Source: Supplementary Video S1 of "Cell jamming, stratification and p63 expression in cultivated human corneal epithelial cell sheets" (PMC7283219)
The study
The authors grow limbal epithelial cells from four human donor corneas into sheets of the kind used to treat limbal stem cell deficiency. They follow cell movement, cell size and shape, sheet thickness and the stem cell marker p63 to assess sheet quality.

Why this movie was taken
It is the basic time-lapse record of the four cultures. Cryopreserved primary cells were thawed and co-cultured with X-ray-irradiated, non-proliferating 3T3-J2 mouse feeder cells on thermo-responsive dishes. Imaging is phase contrast with a 4× objective, with no fluorescent marker. Four panels, one donor each: A (top left) specimen 1, male, 60; B (top right) specimen 2, female, 55; C (bottom left) specimen 3, male, 49; D (bottom right) specimen 4, female, 57. No treatment differs between panels. Images were taken every 20 min from day 2 to day 14; the day is printed in each panel. The exact interval between movie frames is not stated. Scale bar 0.5 mm.

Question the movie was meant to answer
How do the cells in each culture arrange themselves and move over time, and do the four specimens behave alike or differently?

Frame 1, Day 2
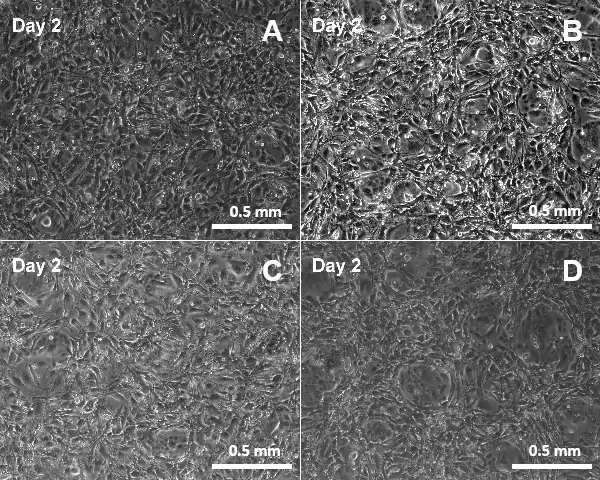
Limbal epithelial cells are founding colonies within a crowded lawn of growth-arrested 3T3-J2 fibroblasts, which they must displace to become a continuous sheet. The limbus houses the stem cells that renew the corneal epithelium; in culture, feeders are known to support their clonal growth through secreted factors and matrix. The irradiated feeders cannot divide, so sustained expansion has to come from the human cells, by division, spreading and migration. The movie asks whether four donors' cells organise and move alike as they do this.

At day 2 the feeders still dominate: spindly, irregular cells with bright phase edges fill most of each field. Smooth, flat, rounded islands interrupt them, and these are most likely the epithelial colonies, with closely joined cells inside and elongated feeders bent around the rim. That wrapping suggests the colonies already press the feeders outward, though one frame cannot show movement. Specimen 4 has the largest islands, about 0.3–0.4 mm across; specimen 2 has several smaller ones, many near 0.2 mm. Islands are sparse in specimen 1 and harder to delimit in specimen 3. Donors may therefore differ in attachment or early growth, but a single field each, with unequal contrast, cannot establish that.

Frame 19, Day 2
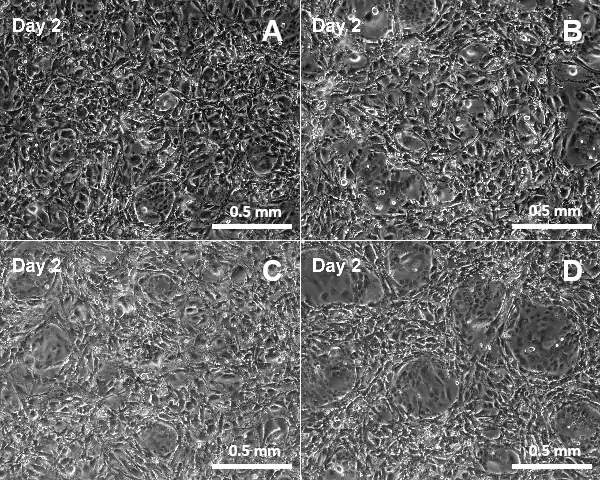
The epithelial colonies are now expanding at the feeders' expense, and where two meet they join. In specimen 4 the central and largest colonies widen to roughly 0.4 mm and 0.45 mm, and feeders caught between the two upper colonies are squeezed into a narrow, aligned bundle. This supports the earlier inference that the colonies push feeders outward. In specimen 2, neighbouring colonies enlarge separately, then lose the feeder strands between them and become one irregular island about 0.4 mm across. The human cells probably link through cadherin junctions, as other epithelia do, while the feeders are pushed aside or detach.

Specimen 1 now shows several small islands of closely packed cells, and specimen 3's are easier to outline, so the earlier sparseness partly reflected small colonies and weak contrast. Specimen 4 still leads. Division and cell spreading could both drive this growth; bright round cells on the colonies may be dividing or dying, which this magnification cannot settle.

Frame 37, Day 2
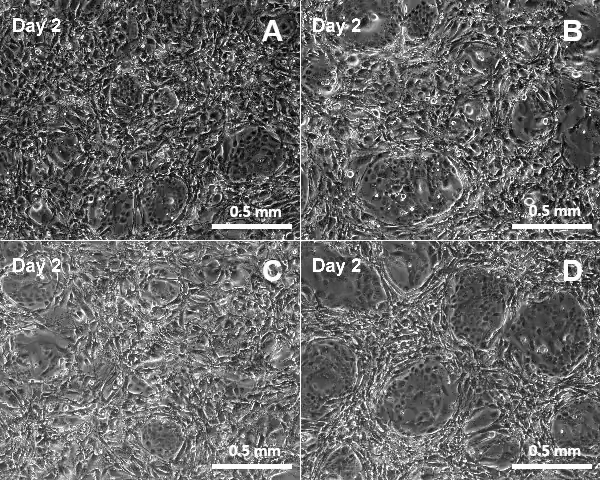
The colonies are now behaving as cohesive tissues: they fuse, then round up together. In specimen 2, the large colony meets a small neighbour, the feeder strand between them is displaced, and the joined island goes from lobed and notched to a smooth oval about 0.65 by 0.4 mm. Contractile tension along the rim, with cell–cell adhesion, would probably pull such a margin smooth; confinement by the surrounding feeders could contribute.

Contact does not always follow closeness. In specimen 4, the two upper colonies stay separated by a thin, compacted feeder band, although the right one has widened to about 0.5 mm. Feeders there now lie in aligned bands between the growing colonies, so they are being crowded together as well as lost.

Specimen 1 is catching up: its rightmost colony grows to about 0.35 mm, and two lower colonies nearly touch. Specimen 3 changes least, its lower colony staying near 0.25 mm, which strengthens the case for differing growth between these cultures, though not yet between donors generally.

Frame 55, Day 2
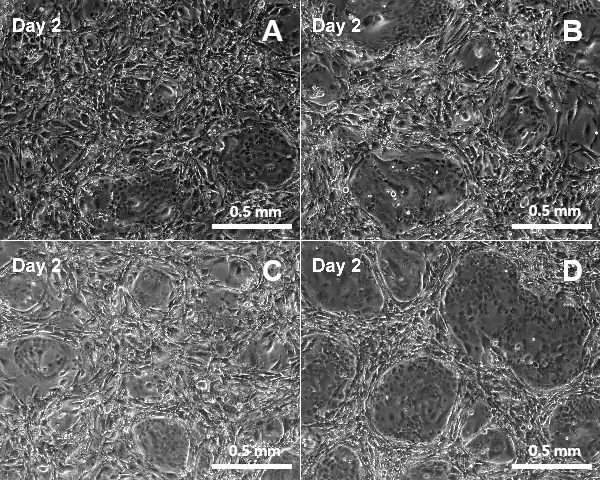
The colonies are now breaching the feeder barriers between them, and fusion makes larger tissues faster than expansion of each rim alone. In specimen 4, the compacted band between the two upper colonies thins and then gives way quickly, leaving a kidney-shaped sheet roughly 1 mm long, with feeders still in its upper notch. That band therefore delayed contact rather than preventing it. Probably pressure from both fronts displaced or detached the feeders until epithelial cells could touch and form junctions.

The same process joins specimen 1's two lower colonies into an island about 0.6 mm long, and two upper colonies in specimen 2.

Specimen 2's lower colony loses its smooth oval outline and spreads unevenly, with streaks of elongated cells inside. Its rounding was temporary, so outward spreading now appears to outweigh rim tension. Specimen 3's lower colony widens from about 0.25 to 0.35 mm and other islands become distinct, so this culture lags but is growing.

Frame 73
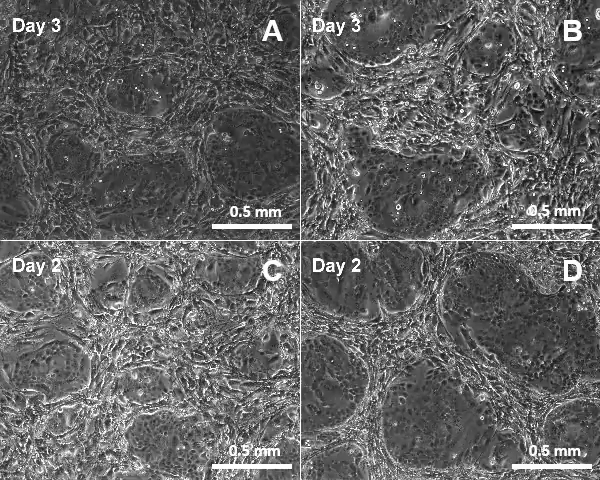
The colonies keep expanding and fusing in all four cultures, and the feeders are confined to narrowing corridors. In specimen 4, the two upper-left colonies join, leaving only a feeder-filled cleft at their lower edge; later the round central colony loses its smooth lower-right rim and absorbs the small colonies beside it. Probably its rim tension gives way as the fronts make new junctions.

Specimen 3 now speeds up: its lower colony widens from about 0.35 to 0.5 mm, so its lag looks more like a delayed start than weak growth. Specimen 1's upper colony becomes a compact oval, while its lower island closes on its left neighbour, with feeders aligned between them.

Growth is not uniform within a culture. Specimen 2's right-hand colony loses its round outline and spreads irregularly among elongated cells, ending as a smaller rounded patch while the larger colonies grow. Cell dispersal, loss or feeder invasion could explain this; phase contrast cannot separate them.

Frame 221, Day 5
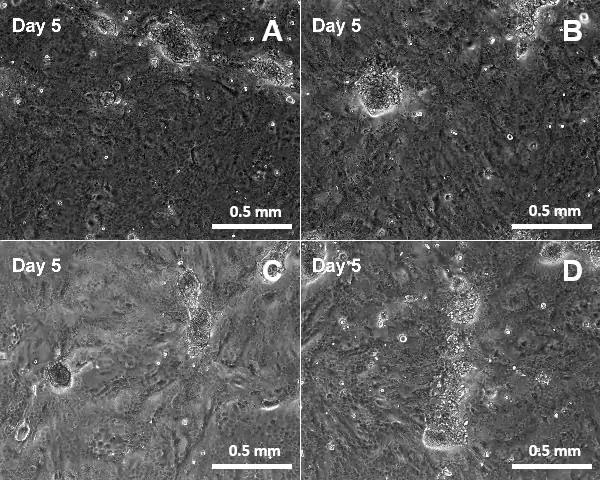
The four cultures have passed from separate colonies to nearly continuous epithelial sheets, and the feeders survive only as isolated remnants. Most of the takeover is already complete by day 4, when feeders persist as thin branching strands along the old colony borders; clearing these is slower. In specimen 4, the branched strand loses its side arm and becomes a granular strip about 1 mm long. In specimen 2, a strand about 0.7 mm long shortens into a rounded clump near 0.3 mm.

Pressure from both fronts, plus feeders pulling on one another once they lose anchorage, probably drives this compaction. The granular texture suggests rounded or dying cells, though trapped epithelial cells could contribute.

Specimen 3 has caught up, supporting a delayed start; its last feeder ring opens and the enclosed colony joins the sheet. Contact does not slow the cells. Tissue movement rises as the corridors close, from roughly 10–20 µm/h early on day 3 to about 40–60 µm/h on early day 4 in all four cultures, and specimen 1 forms curved, aligned streams that fade by day 5. The joined colonies probably move as larger cohorts once feeders no longer hem them in.

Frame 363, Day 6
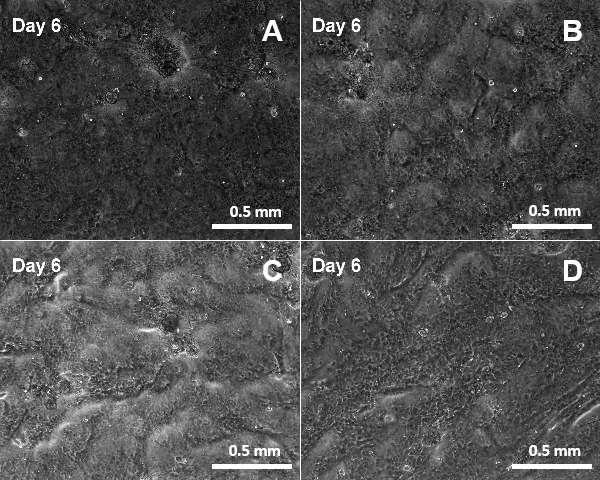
The sheets now part ways: specimen 1's cells all but stop, specimen 2's slow after them, and specimens 3 and 4 keep rearranging while the last feeder-rich remnants break up. Specimen 1's tissue moves at about 33 µm/h early on day 5 but below 3 µm/h by day 6. Specimen 2 falls from about 54 to 5 µm/h over these two days and specimen 3 from about 50 to 22, while specimen 4 stays near 40–55. Crowding and maturing junctions probably restrain the slower sheets, as jamming does in other dense epithelia; falling growth-factor drive could do the same.

In specimen 3, creases gather around the compact clumps during day 5, some converging on them, stand out sharply early on day 6, then reorganise into broad swellings and new curved ridges. Cells held by junctions probably transmit tension and crowding, buckling the sheet; local stratification or lifting from the dish could also create this relief, and phase contrast cannot measure thickness.

Clearance differs too. Specimen 4 loses its long granular strip early, leaving a small ring that later fades. The clumps in specimens 2 and 3 fragment more slowly, specimen 2 develops rounded swellings, and specimen 1's dark, haloed aggregate stays almost fixed.

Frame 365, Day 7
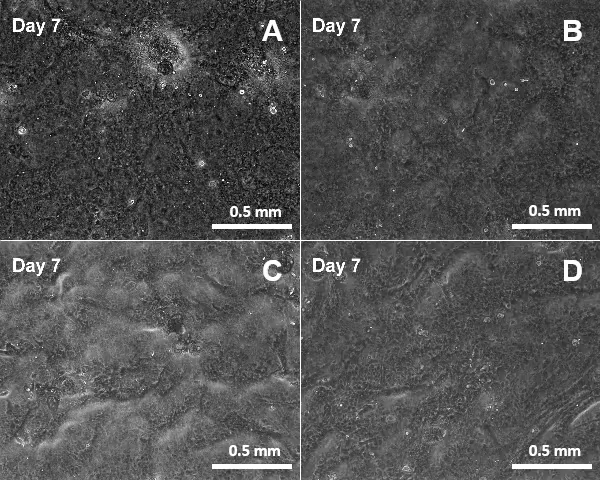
The sheets show no clear biological change here, because this step spans only about 40 min, across the turn from day 6 to day 7. Specimen 1's haloed aggregate and the compact body inside it, specimen 2's granular clump and swellings, specimen 3's ridges and dark clump, and specimen 4's creases all keep nearly the same places. Specimens 2, 3 and 4 look paler and smoother because image contrast drops abruptly, so this is not evidence that dying cells have cleared or that the surface has levelled.

The interval is also too short to tell stable folds from slowly moving ones: at specimen 4's recent speed, cells would travel only about 0.03 mm. For specimens 1 and 2, unchanged positions fit the near-arrest already reached on day 6.

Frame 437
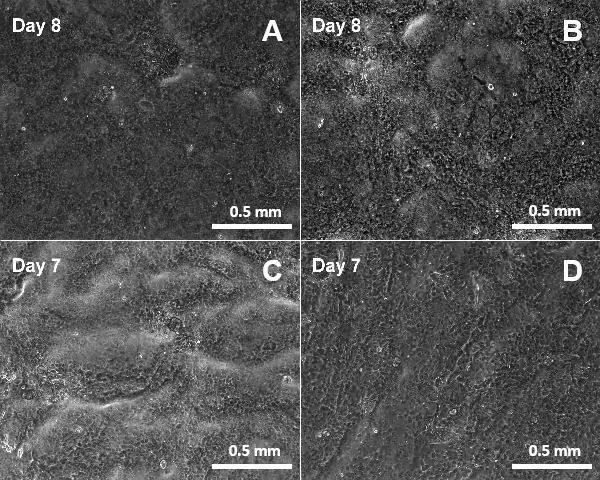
Movement now separates the cultures sharply: specimens 1 and 2 are almost arrested through day 7, specimen 4 keeps streaming, and specimen 3 slows in between. Tissue shifts at only about 1–4 µm/h in the first two, against about 40 µm/h in specimen 4 and a fall from 15 to 9 in specimen 3. Crowding with firm junctions could jam specimens 1 and 2; a quieter, poorly stimulated state would look the same.

Relief is still rebuilt. Specimen 4's creases sharpen across the field, turn steeper, then flatten, leaving a nearly even mosaic; its tissue travels about 0.5 mm meanwhile, so these folds move and dissolve rather than marking fixed structures. In specimen 3, short ridges merge into fewer, longer ones that bound a broad lens-shaped swelling beside the dark clump. Specimen 2's rounded swellings persist and one sharpens into a bright ridge with almost no sideways flow, which suggests local crowding, stratification or lifting.

Clearance is only partial. Specimen 1's aggregate loses its halo, but its compact body, about 0.1 mm wide, remains, and a curved ridge rises at its edge. Specimen 2's clump loosens into a granular remnant. Specimen 3's dark clump persists, becoming indistinct only at the very end.

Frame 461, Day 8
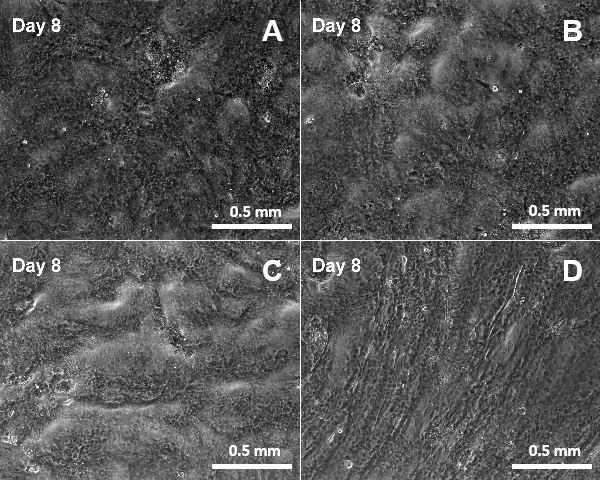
The epithelial sheets are still under shifting mechanical load, and specimen 4 has swung from an even mosaic back to strong alignment. Its cells and creases begin lining up early on day 8, then form steep, nearly parallel streaks across the field, one sharpening into a bright fold about 0.4 mm long. The tissue streams at nearly 50 µm/h meanwhile, so shear within a moving sheet may align it; directional tension or compression through cell junctions could also contribute.

In specimen 3, the lower crease bounding the lens-shaped swelling persists, while other ridges shorten or bend and a dark groove lengthens from the clump into the tissue above. The clump probably anchors or concentrates strain there, perhaps as a weak point in the sheet.

Specimens 1 and 2 begin to creep again, at about 8–10 µm/h after a day at 1–4 µm/h, so their arrest is reversible. Low mounds persist in specimen 2 and specimen 1's ridge softens. Granular remnants remain at the old sites in specimens 1, 2 and 3, which shows how slowly the last feeder-rich material is cleared.

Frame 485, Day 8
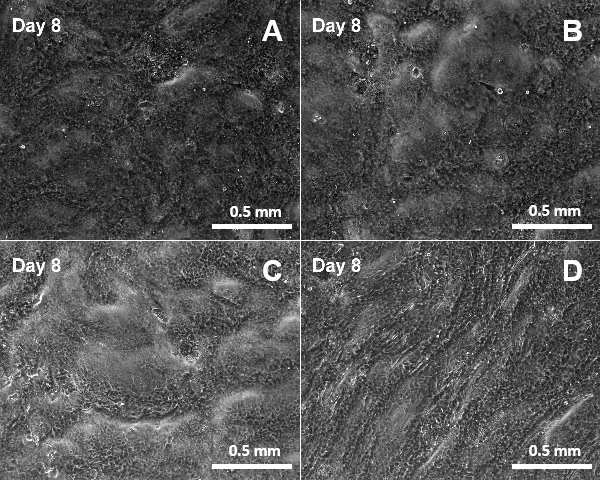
The sheets keep deforming as connected tissues, and specimen 4's alignment is turning rather than locking in. Its steep, parallel streaks tilt progressively and become wavy, while the earlier sharp fold loses definition and a new one, about 0.35 mm long, appears from the field's edge. The tissue itself streams about 0.3 mm in this interval, at roughly 40 µm/h, so the new fold may be carried in as well as formed here. Shear or changing tension, passed through cell junctions, could turn the streaks.

In specimen 3, the lens-shaped swelling becomes rounder and its lower crease bows outward by roughly 0.1 mm. The groove above the clump closes early along its upper part, leaving a short dark patch, while the clump itself becomes rounder and bright-rimmed. This weakens my idea of a spreading weak point: surrounding cells have probably relaxed or covered most of the groove. The swelling could be crowded, stratifying cells or sheet lifted from the dish.

Specimen 2's upper mound gains a curved border about 0.6 mm across. Specimens 1 and 2 creep at only about 6–8 µm/h, and specimen 1's ridge sharpens beside the granular remnant.

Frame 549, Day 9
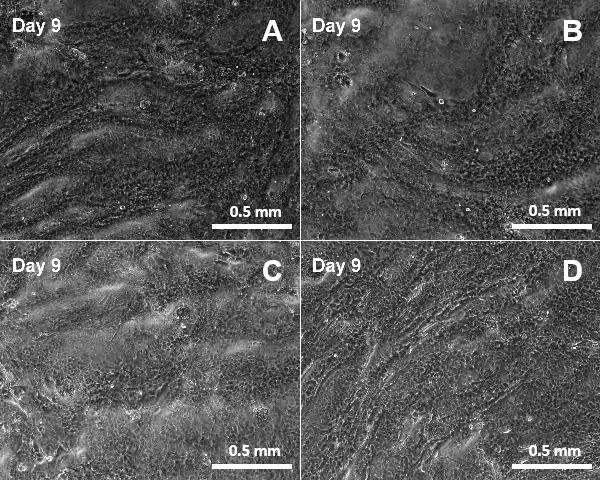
The sheets are flowing as well as folding, and the contrast between cultures narrows as specimens 1 and 2 come back into motion. From about 6–8 µm/h they reach roughly 25 µm/h in early day 9; specimen 3 rises too, and specimen 4's stream, slowing late on day 8, picks up to about 55 µm/h in the opposite direction, carrying tissue about 0.7 mm back. The rise follows an abrupt brightness change at the start of day 9, so the cultures were probably handled or given fresh medium. In confluent human keratinocytes, serum after starvation triggers sheet-wide migration through EGF-receptor signalling (PMC6131553).

Specimen 1 begins lining up late on day 8 and forms arched, wavy streams. In specimen 2, the mounds flatten after a ridge briefly sharpens above them, and curved streams form below. A dark spindle and neighbouring bright cell travel together for about 0.3 mm, roughly half of it late on day 8, while granular remnants move only about 0.1 mm. That indicates shear, though overlying cells could slide over deeper ones.

Specimen 3's swelling loses its relief and its lower crease breaks down. The clump shrinks, splits and shifts by roughly 0.2 mm, so it is not the fixed anchor I proposed.

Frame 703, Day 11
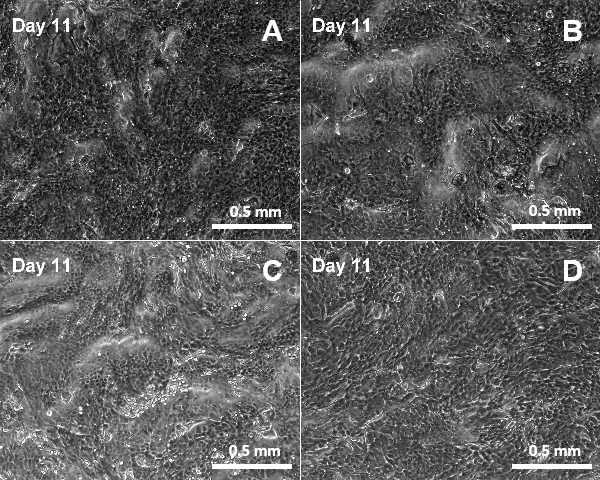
The sheets now move in large sweeps that carry their relief with them, and a daily rhythm is clear. At the start of days 10 and 11, movement jumps in all four cultures, in specimen 1 from about 40 to 80 µm/h on day 11, then fades over the day. Each jump follows an abrupt brightness change, so handling or fresh medium probably re-stimulates the cells.

Specimen 1 loses its arched streams by day 10 and forms new oblique ones as its tissue sweeps about 0.5 mm one way; late on day 10 it reverses and travels about 1 mm back. Its dark remnant stays within 0.1 mm on day 11, so the sheet slides past an anchored body. Rounded bodies and short ridges then appear.

In specimen 2, a bright round cell and an elongated fleck move together for more than 0.5 mm, fastest early on day 11, and the ridge beside them shifts the same way. Specimen 4 travels nearly 2 mm, about a field width, so the cells seen have been largely replaced; its fanned streaks give way to short, elongated cells in locally varied alignment. In specimen 3, two ridges bend into arches and, during day 11, the lower one breaks into a granular strip about 0.5 mm long, perhaps where surface cells shed or die.

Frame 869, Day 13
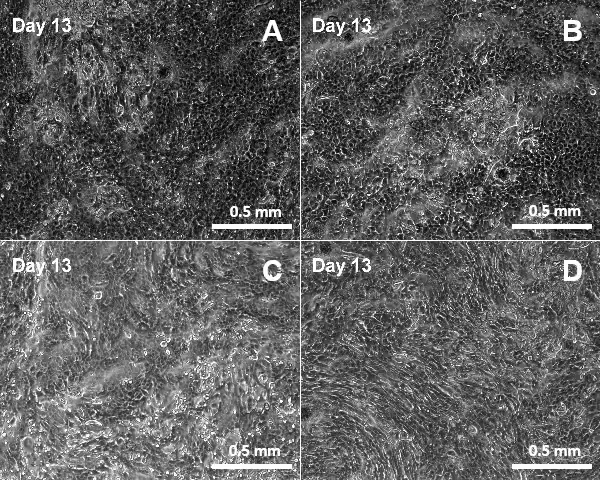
The sheets are becoming rougher at the surface while still moving in daily bursts. At the start of days 12 and 13, specimens 1 and 2 jump to about 33–45 µm/h, specimen 3 to 50–55 and specimen 4 to 70–80. By the end of each day specimens 1 and 2 are down to roughly 7–11 µm/h, while specimens 3 and 4 stay faster. The cultures therefore share a rhythm but differ in how quickly it dies away.

In specimen 3, the day 11 arches are lost and cells align beside a new steep ridge about 0.9 mm long; later on day 13 it drifts sideways and breaks into granular fragments. Its granular patches widen across the lower tissue, probably as superficial cells round up and shed, though phase contrast cannot confirm death.

Specimen 4's cells elongate into steep parallel streams by day 12–13, then turn into sweeping arcs, so its alignment again reorients rather than matures into a fixed pattern.

Specimen 2's ridges flatten, and a rough patch spreads from about 0.4 to 0.7 mm. A dark body beside it holds its place to within 0.1 mm on day 13 while tissue around it moves about 0.4 mm, so it is probably anchored to the dish or to deeper cells. Another in specimen 1 stays equally fixed.

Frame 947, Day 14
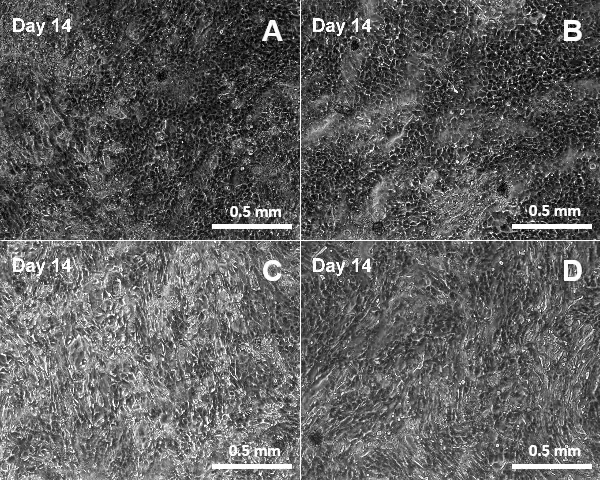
The sheets are still flowing on the final imaging day, in one more burst that fades before the record ends. Early on day 14 the tissue moves at about 44 µm/h in specimens 1 and 2, 56 in specimen 3 and 76 in specimen 4; in the last two hours all are near or below 20 µm/h and still slowing. Falling nutrients or growth factors in ageing medium could explain the fade, as could crowding.

Specimen 2 shows the sheet slipping past an obstacle. Its rough patch sharpens early, then moves roughly 0.4 mm, as a bright ridge travels the same way and weakens, while the nearby dark body shifts only about 0.1 mm. The patch also loses its coarse relief and clearer polygonal cells surround it, perhaps after shedding or flattening.

Specimen 1 briefly forms steep streams, then returns to a mottled mosaic. Specimen 4's arcs break up, reform as parallel streaks and turn oblique again. Specimen 3's ridge leaves the view as its tissue moves about 0.7 mm, bringing the rough, elongated zone across the field; wider surface turnover may add to this, but transport explains much of the spread. All four cultures thus became sheets without becoming static, but their timing, alignment and surface texture differ.

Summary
Limbal epithelial cells rebuilt a continuous sheet by displacing non-dividing feeder fibroblasts. On day 2 they formed small cohesive colonies within the feeder lawn. By days 2–3 the colonies had enlarged and fused, crowding feeders into aligned corridors. Division, spreading and migration probably all contributed, with junctions holding the cells together. Most feeders were displaced by day 4, the sheets were nearly continuous by day 5, and granular remnants persisted longer.

Movement rose as colonies merged, to about 40–60 µm/h early on day 4. It then almost stopped in specimen 1 (late day 5 to day 7, below 3 µm/h) and specimen 2 (late day 6 to day 7, about 5 µm/h or less), slowed to about 9 µm/h in specimen 3 by late day 7, and stayed near 40–50 µm/h in specimen 4 until a brief dip late on day 8. From day 9 all four moved in daily bursts that faded over each day. Ridges and swellings, present from about day 6, were often carried along or rebuilt; crowding, tension, stratification or local detachment could cause them. At day 14, polygonal cells prevail in 2 and much of 1, elongated cells in 3 and 4.

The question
All four cultures follow one sequence: separate colonies, growth and fusion, continuous sheets, then collective motion. They differ in pace and later pattern. Specimen 4 led early and specimen 3 started late but caught up. The clearest difference is after confluence: specimens 1 and 2 nearly arrested and later restarted, specimen 3 slowed, and specimen 4 barely paused. Later bursts faded furthest in 1 and 2 on days 12 and 13. One field per donor, unequal contrast and no replicates mean these differences cannot be assigned to donor, age or sex.

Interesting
1. Movement jumps at the start of each day from day 9, just after an abrupt brightness change. Fresh medium or handling probably re-stimulates the sheet; in starved confluent human keratinocytes, serum triggers sheet-wide migration needing EGF-receptor signalling (PMC6131553). I am confident of the rhythm, less of the cause. The same step on days 6 and 7 did not restart specimen 1, so its cells may then have been jammed or unresponsive. Test with logged or mock medium changes, EGF and an EGF-receptor inhibitor.

2. Dark bodies in specimens 1 and 2 stay within about 0.1 mm on day 13 while tissue around them moves 0.2–0.4 mm, often with reversals on other days. This argues against stage drift and shows the sheet slipping past anchored material. Whether superficial cells slide over basal ones is unknown; test with sparse labelling and confocal time-lapse.

3. Specimens 3 and 4 end with elongated, aligned cells. They also move fastest at the start of the final day's burst, so shear may stretch them; altered differentiation or surviving fibroblasts are alternatives. I am confident of the shape, not its meaning. Stain for keratins, p63, vimentin and a mouse-specific marker.

